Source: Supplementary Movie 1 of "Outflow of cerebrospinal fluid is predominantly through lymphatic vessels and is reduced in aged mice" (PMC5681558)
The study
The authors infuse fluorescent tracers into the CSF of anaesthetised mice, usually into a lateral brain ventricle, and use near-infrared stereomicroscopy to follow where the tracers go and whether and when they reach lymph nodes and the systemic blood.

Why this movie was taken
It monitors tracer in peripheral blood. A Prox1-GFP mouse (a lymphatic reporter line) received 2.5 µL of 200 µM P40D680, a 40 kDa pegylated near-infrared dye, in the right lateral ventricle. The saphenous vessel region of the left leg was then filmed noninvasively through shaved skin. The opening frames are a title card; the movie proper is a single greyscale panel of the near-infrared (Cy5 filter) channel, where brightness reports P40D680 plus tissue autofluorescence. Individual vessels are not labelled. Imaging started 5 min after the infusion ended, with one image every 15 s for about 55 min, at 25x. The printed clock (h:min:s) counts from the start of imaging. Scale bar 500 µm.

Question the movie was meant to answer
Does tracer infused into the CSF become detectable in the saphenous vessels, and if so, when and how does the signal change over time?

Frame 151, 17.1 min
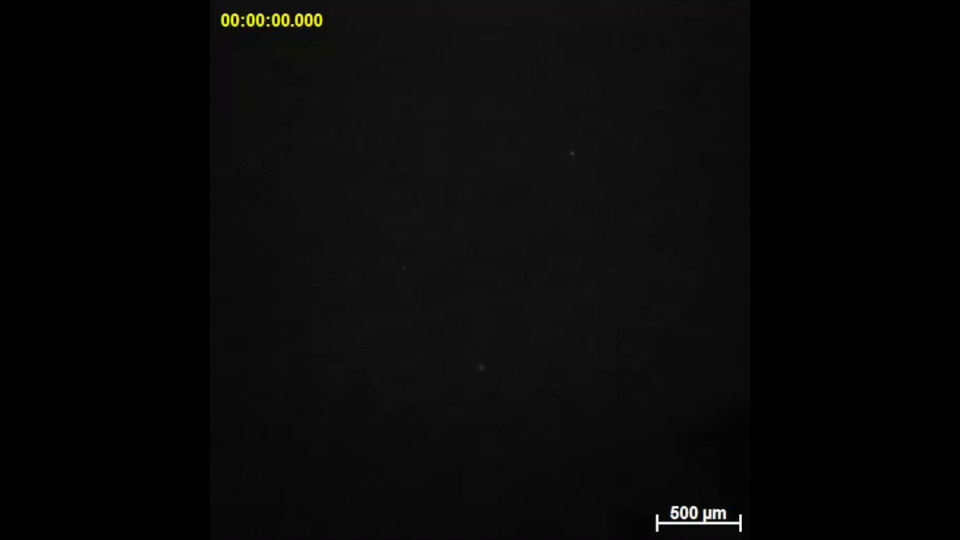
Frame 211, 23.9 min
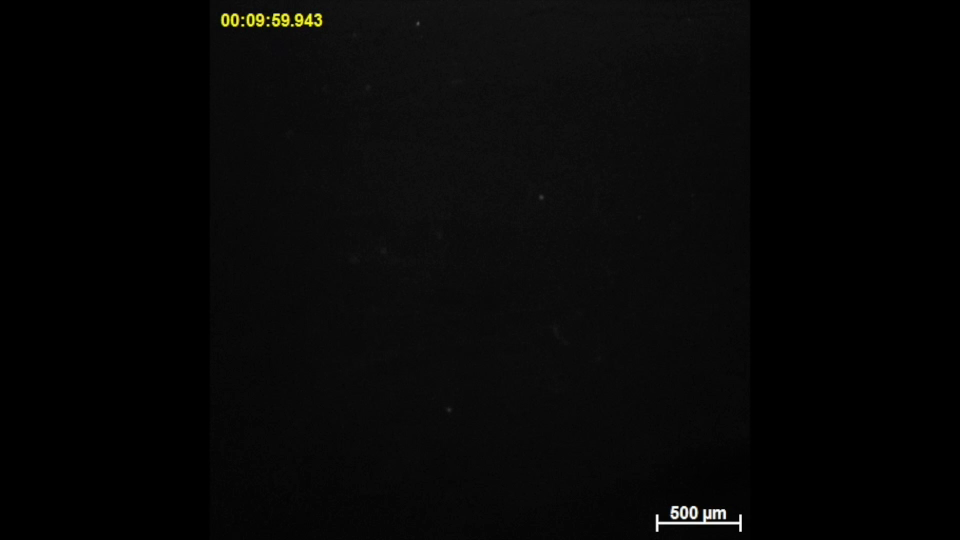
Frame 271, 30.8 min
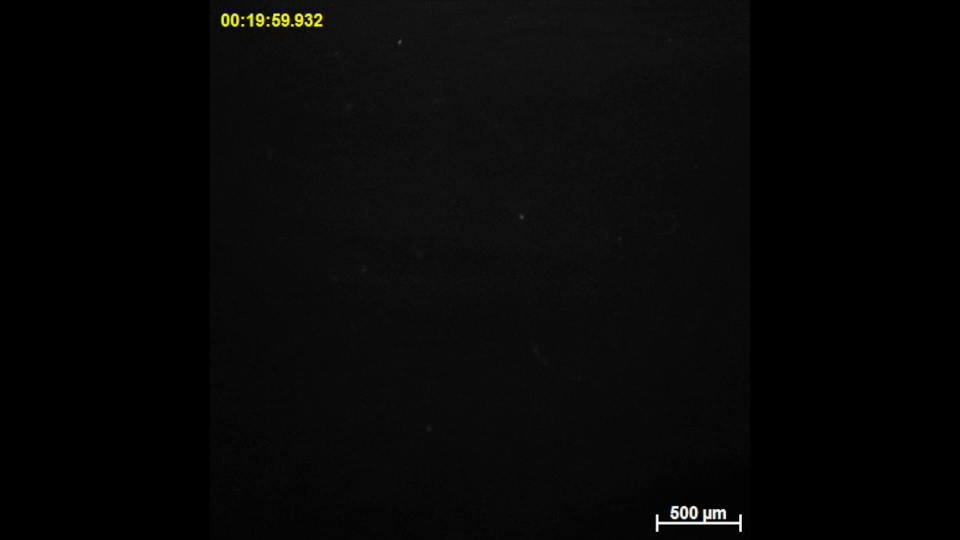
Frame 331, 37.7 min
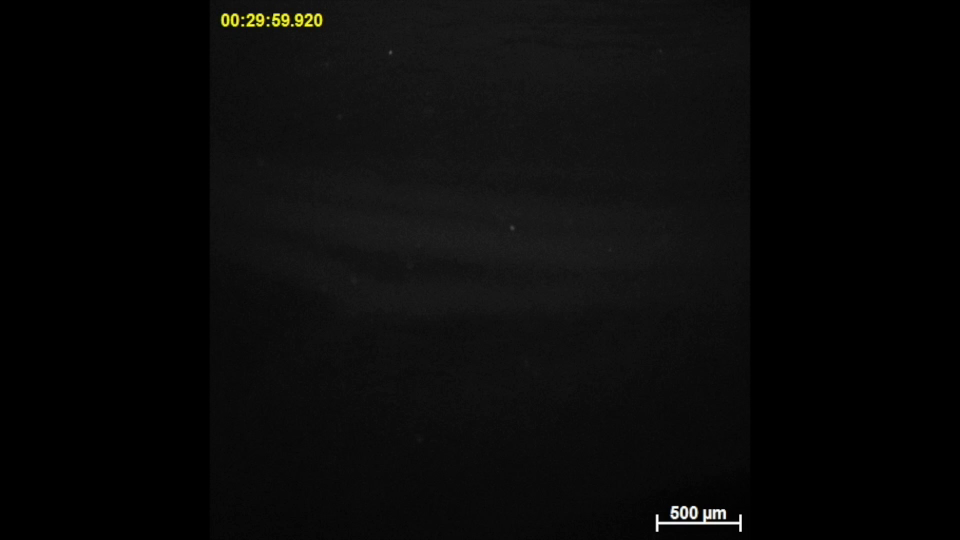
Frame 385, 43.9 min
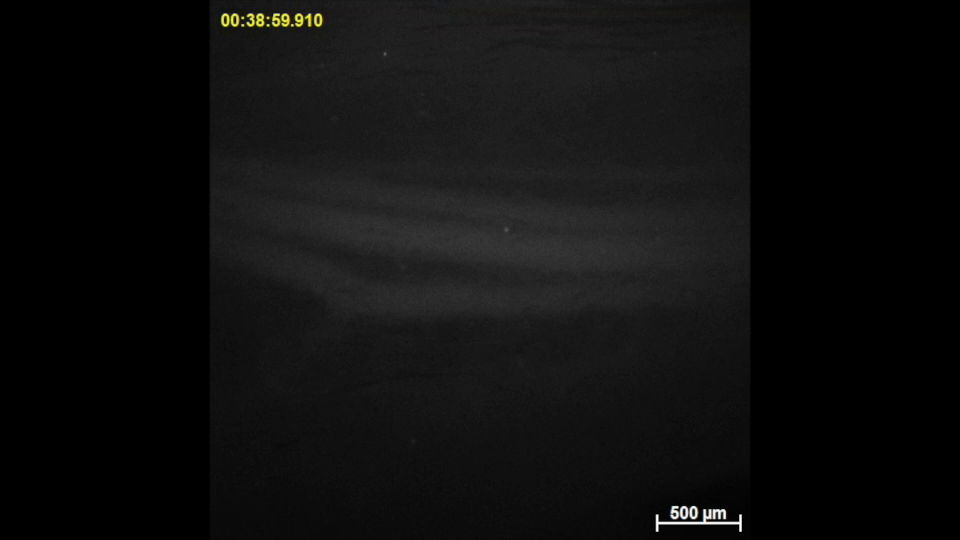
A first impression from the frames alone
Tracer enters blood after a long lag, then its rate of gain increases. The vessels cannot be told from tissue at clock 0 or 10 min. They are marginal at 20 min and plain by 30 min, and the notes put the brightest vessel's rate of gain about fourfold higher at 34-39 min than at 20-23 min. If plasma received a constant fraction of a well-mixed CSF pool, with slow loss, entry should be fastest early and then ease. Quickening entry instead suggests at least one filling compartment in series between ventricle and blood, such as subarachnoid spread, lymphatic vessels or nodes. A detection threshold could delay the apparent onset, but it would not make the gain steepen once the vessels are measurable. Display nonlinearity, recovery from anaesthetic or infusion effects, and slow venous entry remain possible.

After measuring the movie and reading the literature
Brain-fluid dye reaches blood late, then quickens
In three of three filmed mice, dye placed in the brain fluid was undetectable in leg blood vessels until roughly 24-29 minutes after infusion and then arrived at a rate that climbed for many minutes, as expected if it first had to fill other spaces, although the movies do not show which ones.

Dye placed in the brain ventricle takes a long time to show in leg blood and, once it shows, arrives faster and faster for a while. This was so in 3 of 3 leg movies. The cause is untested here: no file follows lymph and blood in one mouse or blocks lymph outflow.

In this movie, after correcting for an 80-pixel skin drift, vessel minus tissue stays near one grey level until 16 min on the clock, passes three baseline SDs at 19.0 min, and reaches 9.5 at 30 and 46 at 54 min. The rate of gain is 3.5 times higher at 34-39 than at 20-23 min (95% 2.9-4.8), 2.8 times in a second vessel. It then levels off to about 48 min and eases, so quickening is a phase. A single delayed compartment fits worst of the delay models in all three legs.

Simple artefacts do not explain it. Some steepening survives a strong opposite display curve. The paper's intravenous steps show the leg signal is prompt and linear in dose, and its count-scale averages curve upward. Tissue brightening keeps a steady share of vessel brightening in Movie 1, against leaking dye; in Movies 4 and 5 that check was unreliable. Against the claim, published aged-group means give no steepening by simple arithmetic, though averaging mice with different onsets blurs this.

Upstream filling is the likeliest reading. In Movie 2, one other mouse, neck nodes and lymph vessels ramp from 7-12 min and still rise at 25, the right order to feed a quickening blood signal. Cisterna magna infusion, which bypasses the ventricle, leaves the transit near 24-25 min but the young curve eases late. That hints that the lag is downstream of the ventricle and that ventricular mixing prolongs the quickening; doses differed, so it is tentative. Outflow rising with time, or slow venous entry, could mimic the curve.

The finding is in the paper. The delay is the movie's headline and Fig. 5b plots the bend, although the text says 'steady linear'. Reviewers debated threshold, venous entry and ventricular transit, and the authors did not exclude venous entry. A human model of CSF-to-blood transfer also needed a lag. Only the argument from curvature is left over. By eye, Movie 1 matches Fig. 7a and Movie 4 matches Fig. 5a, so their descriptions seem exchanged; the kinetics are similar. Low interest.

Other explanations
1) Detection threshold alone: cannot bend a measured curve; limit near 0.2% of dose against 21.6% at 60 min. <5% as sole cause. 2) Display gamma, codec floor or drift: convexity survives power 0.5 (weakly after 24 min) and the count-scale plots show it. <5%. 3) Bleaching of autofluorescence hides the start: real (vessel ROI 17.1 to 13.1 in 12 min; Fig. 5b legend), delays raw onset, mostly removed by subtraction. Minor. 4) Leakage into skin: in Movie 1 tissue gains a steady 0.30-0.43 (below) and 0.33-0.44 (above) of the vessel rate from 25 to 54 min, against leakage; but in Movie 4 the lower-tissue share rises from 0.20 to 0.32 (near-black tissue there makes it unreliable) and Movie 5 is too noisy (0.13-0.69). So disfavoured in 1 of 3 legs, not tested in 2. About 5-10%. 5) Outflow itself rising with time (recovery from infusion or anaesthesia): same curve, not excluded, untested. About 20%, may coexist. 6) Slow direct venous entry through a filling subarachnoid space: also a series compartment; curve shape cannot tell it from lymph. Dark facial vein and early nodes argue against; authors concede it is not ruled out. About 15% as main route.

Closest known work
Nearest: PMC5681558 (source, opened): same lag and same upward-curving plot; only the use of the curvature is left over. PMC9250213 (opened at passages): 161 patients, intrathecal gadobutrol, best fitted with an absorption lag plus first-order CSF-to-blood transfer; same idea, but human, hours, small molecule. PMC10821255 (opened at passages): mice, cisternal 40 kDa dextran; cites the source's 25-30 min delay, and ligating deep cervical afferents lowers blood tracer at about 18 min; supports the route, no curve-shape analysis. PMC6338719 (opened at passages): same lab and leg assay under anaesthesia and different infusion rates. PMC6794292 and PMC8262318 seen only as abstracts. The lab's earlier skin and peritoneum paper (source ref. 35) was not opened.

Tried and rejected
Drift, by spot tracking and registered profiles. Gamma 0.5 to 2.2: ratio changes, never falls to 1 for 34-39 against 20-23. Leakage, by tissue/vessel rate ratio: against it in Movie 1 only. Single compartment with delay: poorest of the three delay models in 3 of 3 legs. Chain length: not identifiable (2-chain plus delay best in Movie 4; 12 stages in Movie 1; 6-8 in Movie 5). Movie 5 power-law fit to 40 min gave a meaningless exponent (12.5) and was discarded. Integrated Movie 2 lymph signal is convex, but in another mouse, so only a plausibility check. Movie 4 tissue below the bundle is near black; spot trackers in Movies 4 and 5 were noisier. Bootstrap intervals reflect pixel noise only, not choice of region or mouse.

